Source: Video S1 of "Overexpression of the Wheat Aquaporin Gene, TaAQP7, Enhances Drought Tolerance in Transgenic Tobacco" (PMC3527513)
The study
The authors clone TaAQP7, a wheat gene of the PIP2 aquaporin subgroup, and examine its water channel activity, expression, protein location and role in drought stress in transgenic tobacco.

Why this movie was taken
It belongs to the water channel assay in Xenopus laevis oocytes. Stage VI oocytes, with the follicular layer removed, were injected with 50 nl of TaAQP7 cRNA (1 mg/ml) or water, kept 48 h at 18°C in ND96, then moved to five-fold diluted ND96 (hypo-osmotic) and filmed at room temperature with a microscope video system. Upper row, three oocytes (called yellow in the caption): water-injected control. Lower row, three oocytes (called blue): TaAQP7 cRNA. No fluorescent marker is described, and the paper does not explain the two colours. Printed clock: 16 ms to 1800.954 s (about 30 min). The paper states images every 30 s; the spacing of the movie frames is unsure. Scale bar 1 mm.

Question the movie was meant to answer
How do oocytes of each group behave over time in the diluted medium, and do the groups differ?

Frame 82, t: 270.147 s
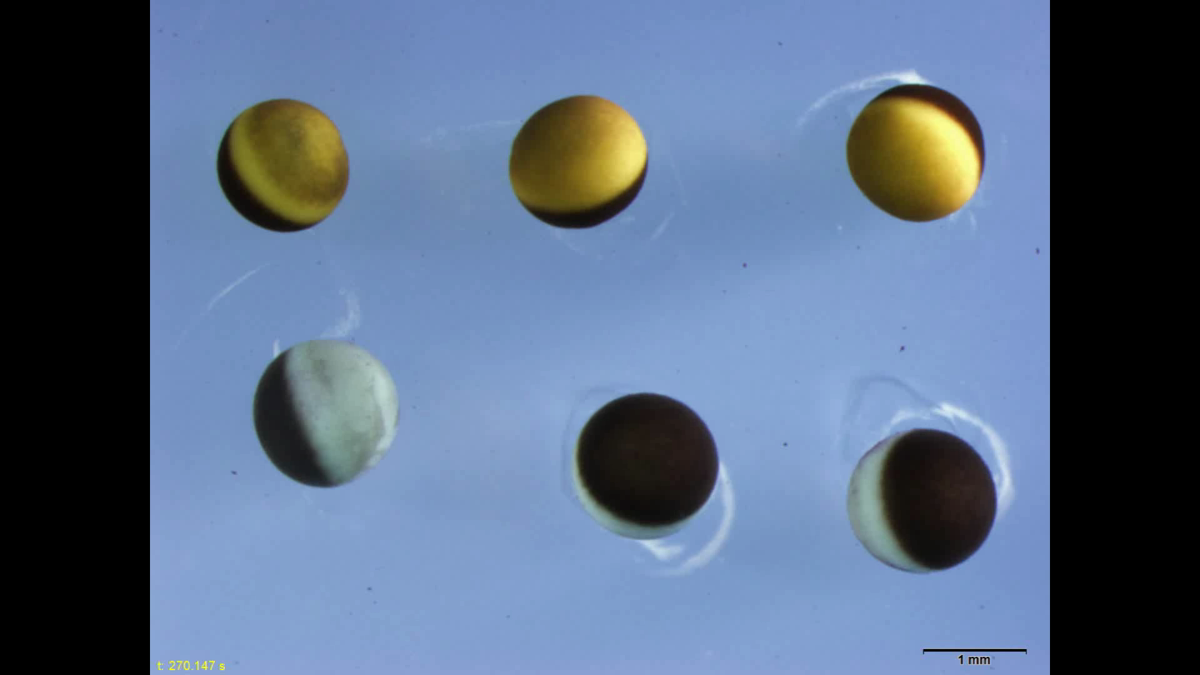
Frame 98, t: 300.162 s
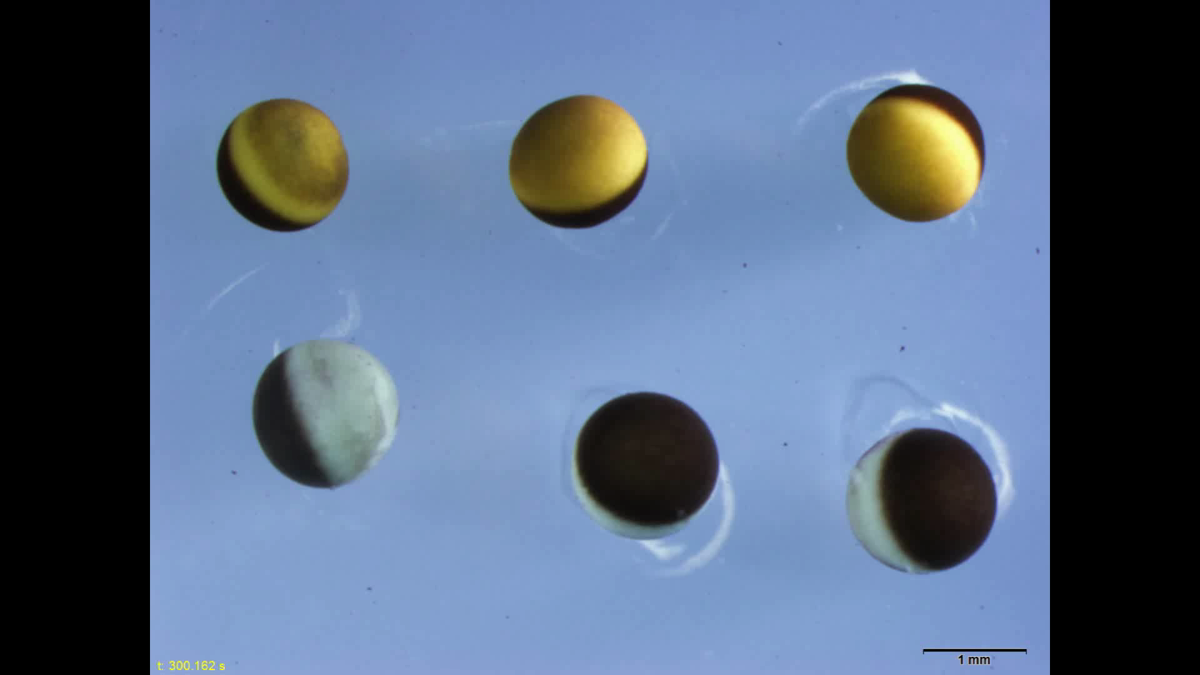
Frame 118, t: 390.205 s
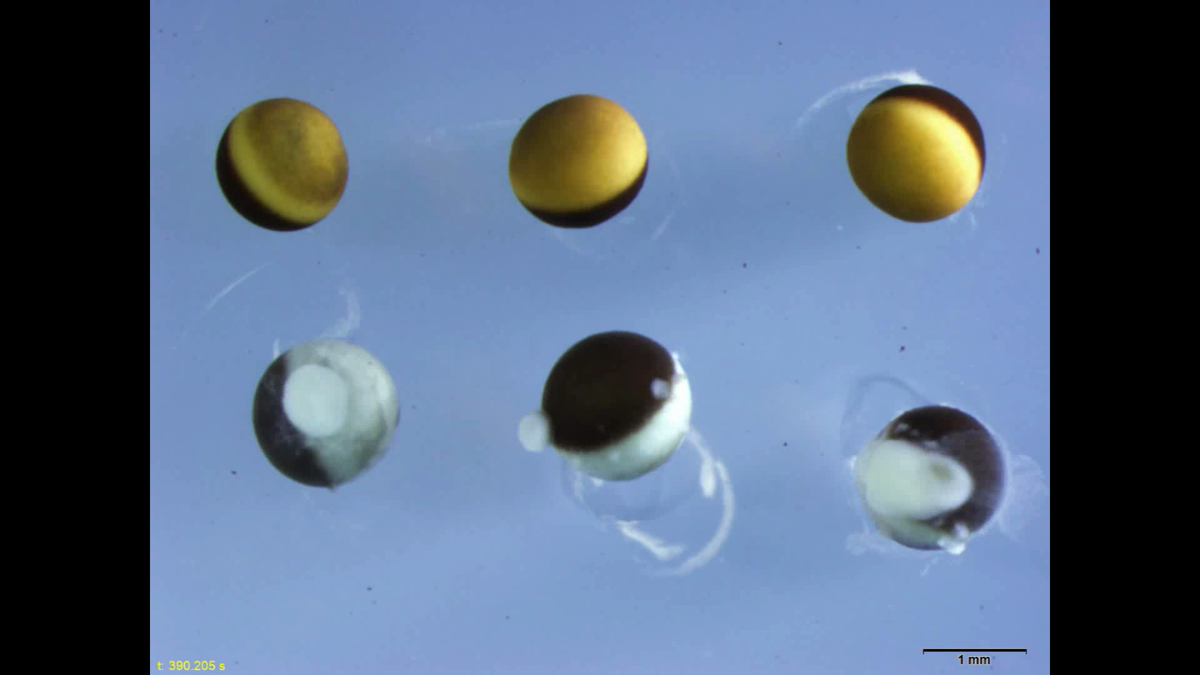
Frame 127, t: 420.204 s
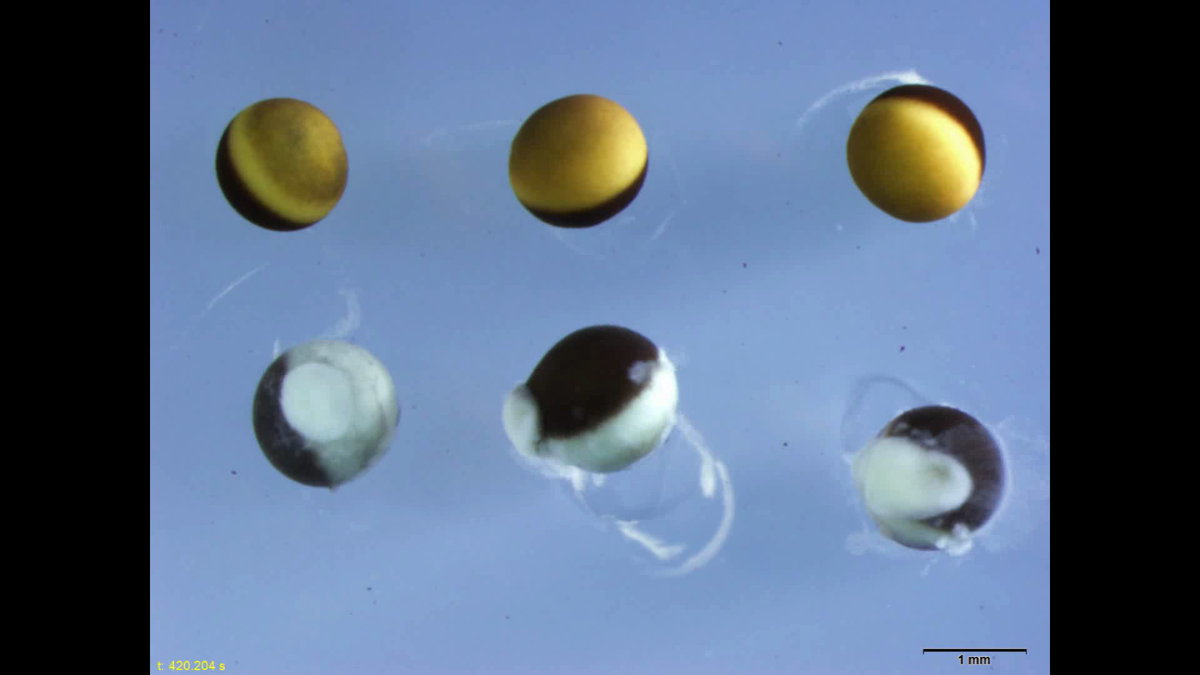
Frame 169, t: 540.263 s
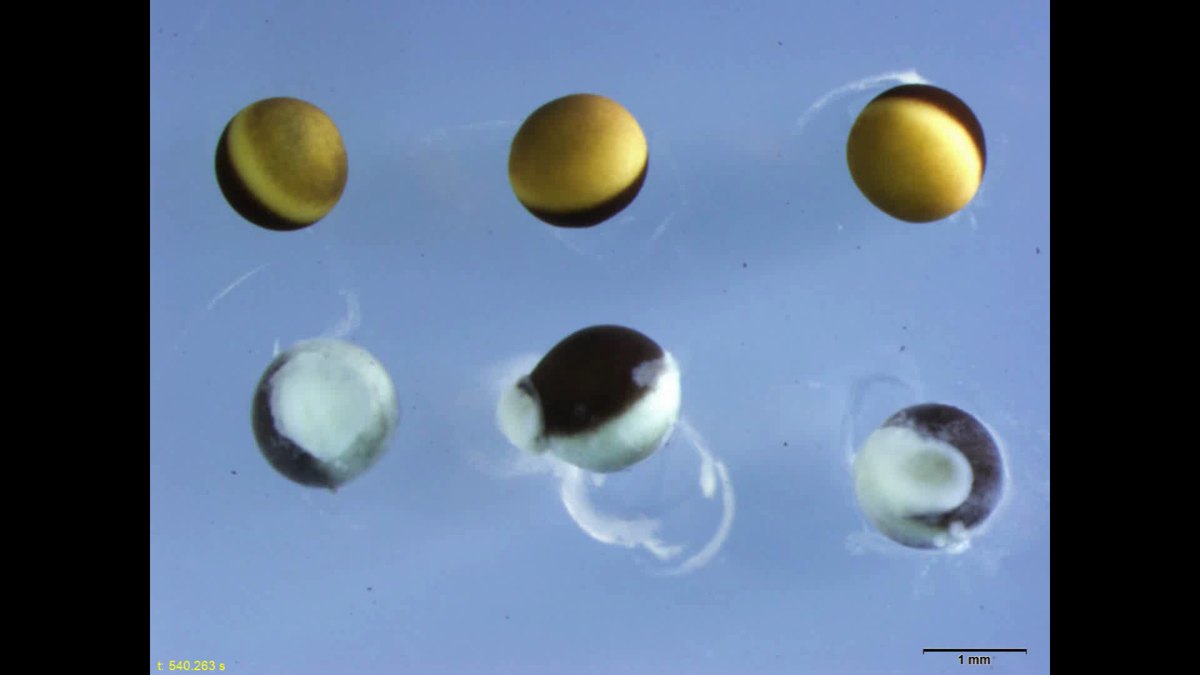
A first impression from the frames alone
Weak points arise at several sites along the animal-vegetal pigment boundary rather than at one puncture. Frames: the middle cell's first speck lies where dark cortex meets pale vegetal surface, and a second site opens on the opposite side, also near the boundary. The right-hand cell carries a row of several pale specks along its boundary in one image, plus lumps at its underside. Knowledge: one injection leaves one needle track, and animal and vegetal cortices of frog oocytes differ in pigment and cytoskeleton. Inference: the equatorial transition may be a mechanical seam where a stretched cortex parts first, or where water enters or bulges unequally. Only three cells are seen, each from one side.

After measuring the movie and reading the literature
Swollen frog eggs spring leaks in a row
In one of three over-swollen frog egg cells carrying a wheat water channel, five small pale spots, probably leaks, appeared within about 30 seconds in a row just on the dark side of the line between the dark and pale halves, although the same cell had already changed at two places in its pale half.

A frog oocyte has a dark animal half and a pale vegetal half. Oocytes making the wheat water channel swell in dilute medium until they break; the three water-injected controls stay whole. The first reader proposed that breaks start at several places along the dark-pale line.

What could not be tested comes first. No injection site is marked, each cell is seen from one side, pictures are 30 s apart, and nothing measures the cell surface. The cause is therefore open.

Several places: yes in the right-hand oocyte, and probably in the middle one, so 2 of 3. The right cell shows no speck on its dark side at 300 s and five at 330 s. Had they merely turned into view? The axis tilted by 21 degrees, and two landmarks on the pale side fit that tilt with little spin. For any spin between -20 and +10 degrees all five sites were already facing us, and blank. Planted test spots were almost always found. The middle cell has two sites 127 degrees apart. The left cell has a pimple and a dome whose base is hidden.

Along the boundary: only partly. The row, in 1 of 3 cells, lies 8 to 18 degrees inside the dark half, and its plane is tilted 15 degrees from the pigment axis. Turned freely as one rigid set, it would sit so close to the boundary in 2.3% of placements. Yet the same cell had changed earlier at two pale-side places, about 14 and 29 degrees below the line, and the left cell's dome is centred on the pale side. Pale leaks on a pale surface are easily missed, so the true share of vegetal breaches is unknown.

At 360 s the right cell's main outflow lies between specks whose separation has grown from about 20 to 65 degrees, as if the row parted; identity of the specks is inferred.

The premise about the needle also weakens: a published protocol injects close to the boundary, so single sites in the other two cells may be needle tracks. A row left by handling, such as a pipette rim, is nearly as likely as a natural weak belt, since the row is planar and somewhat tilted.

The paper reports swelling and permeability only, and its curve ends at 300 s, when the first specks appear. Searches found no map of osmotic breaches by latitude. Bursting itself is expected; the level row in one cell is the unusual part. Marked needle sites, several views, one-second pictures and many cells would decide.

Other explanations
1. Needle track near the boundary. For: a published protocol injects in the vegetal hemisphere 'very close to the animal hemisphere' (PMC2789030), so one near-boundary site needs no seam; the source passages read give no injection site. Against: not five specks over 90 deg on the dark side. About 35% for single sites in the middle or left cell; about 5% for the row.
2. Handling or collagenase damage (forceps, pipette rim, contact line). For: 2 h collagenase; a rim would leave a planar arc, and the row is planar (1.1 deg rms) but tilted 15 deg from the pigment axis, which suits this rival. Against: near-match to latitude would be chance, about 2.3% for a freely turned rigid row. About 35% for the row.
3. Visibility bias. For: vegetal leaks show only at the limb or as faint brightening. Against: cannot explain the blank rest of the dark cap, where planted spots are recovered. About 15% as the whole explanation; certainly part of it.
4. Debris on the cell. For: pale cloud appears later. Against: specks stay with the cell and persist over later pictures. About 5%.
5. Old specks turned into view. Against: landmarks and blank sites over spins of -20 to +10 deg. About 3%.

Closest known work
Nearest opened: PMC2789030 (passages read), oocyte microinjection, needle enters the vegetal hemisphere very close to the animal hemisphere. Same region and cell; no swelling or rupture. What is left as new is the row of at least five near-simultaneous openings in one cell. PMC7750460 (passages read): hypotonic tension-induced rupture in CHO cells; same physical cause, no polarity. PMC9415547 (passages read): oocyte membrane stability, warns of osmotic rupture; no map. PMC5936062, PMC6328568 (passages read): amphibian oocyte aquaporin assays; no rupture sites in the passages searched. PMC4210196, PMC9612257, PMC5877580 (searched): nothing on rupture site. Ten searches found no map of osmotic breach by latitude; older closed literature was not checked.

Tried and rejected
Specks turned into view (rejected over spins of -20 to +10 deg, all five sites). Detector blindness away from the boundary (planted spots). Compression flicker (specks steady over repeats of each picture). Control spot hits (one pigment edge point). Sphere fit of the right cell at frame 114 failed because the outflow covers the boundary; angles there use a hand-set circle. First detection script printed nothing and was rerun. First crops missed parts of cells and were redrawn. Dropped: 'first breaches lie on the boundary', and the p of 0.001 as the main evidence, replaced by the rigid-row 2.3%. In that null, 0 placements had as small a latitude spread, but this was chosen after seeing the row and is not relied on.

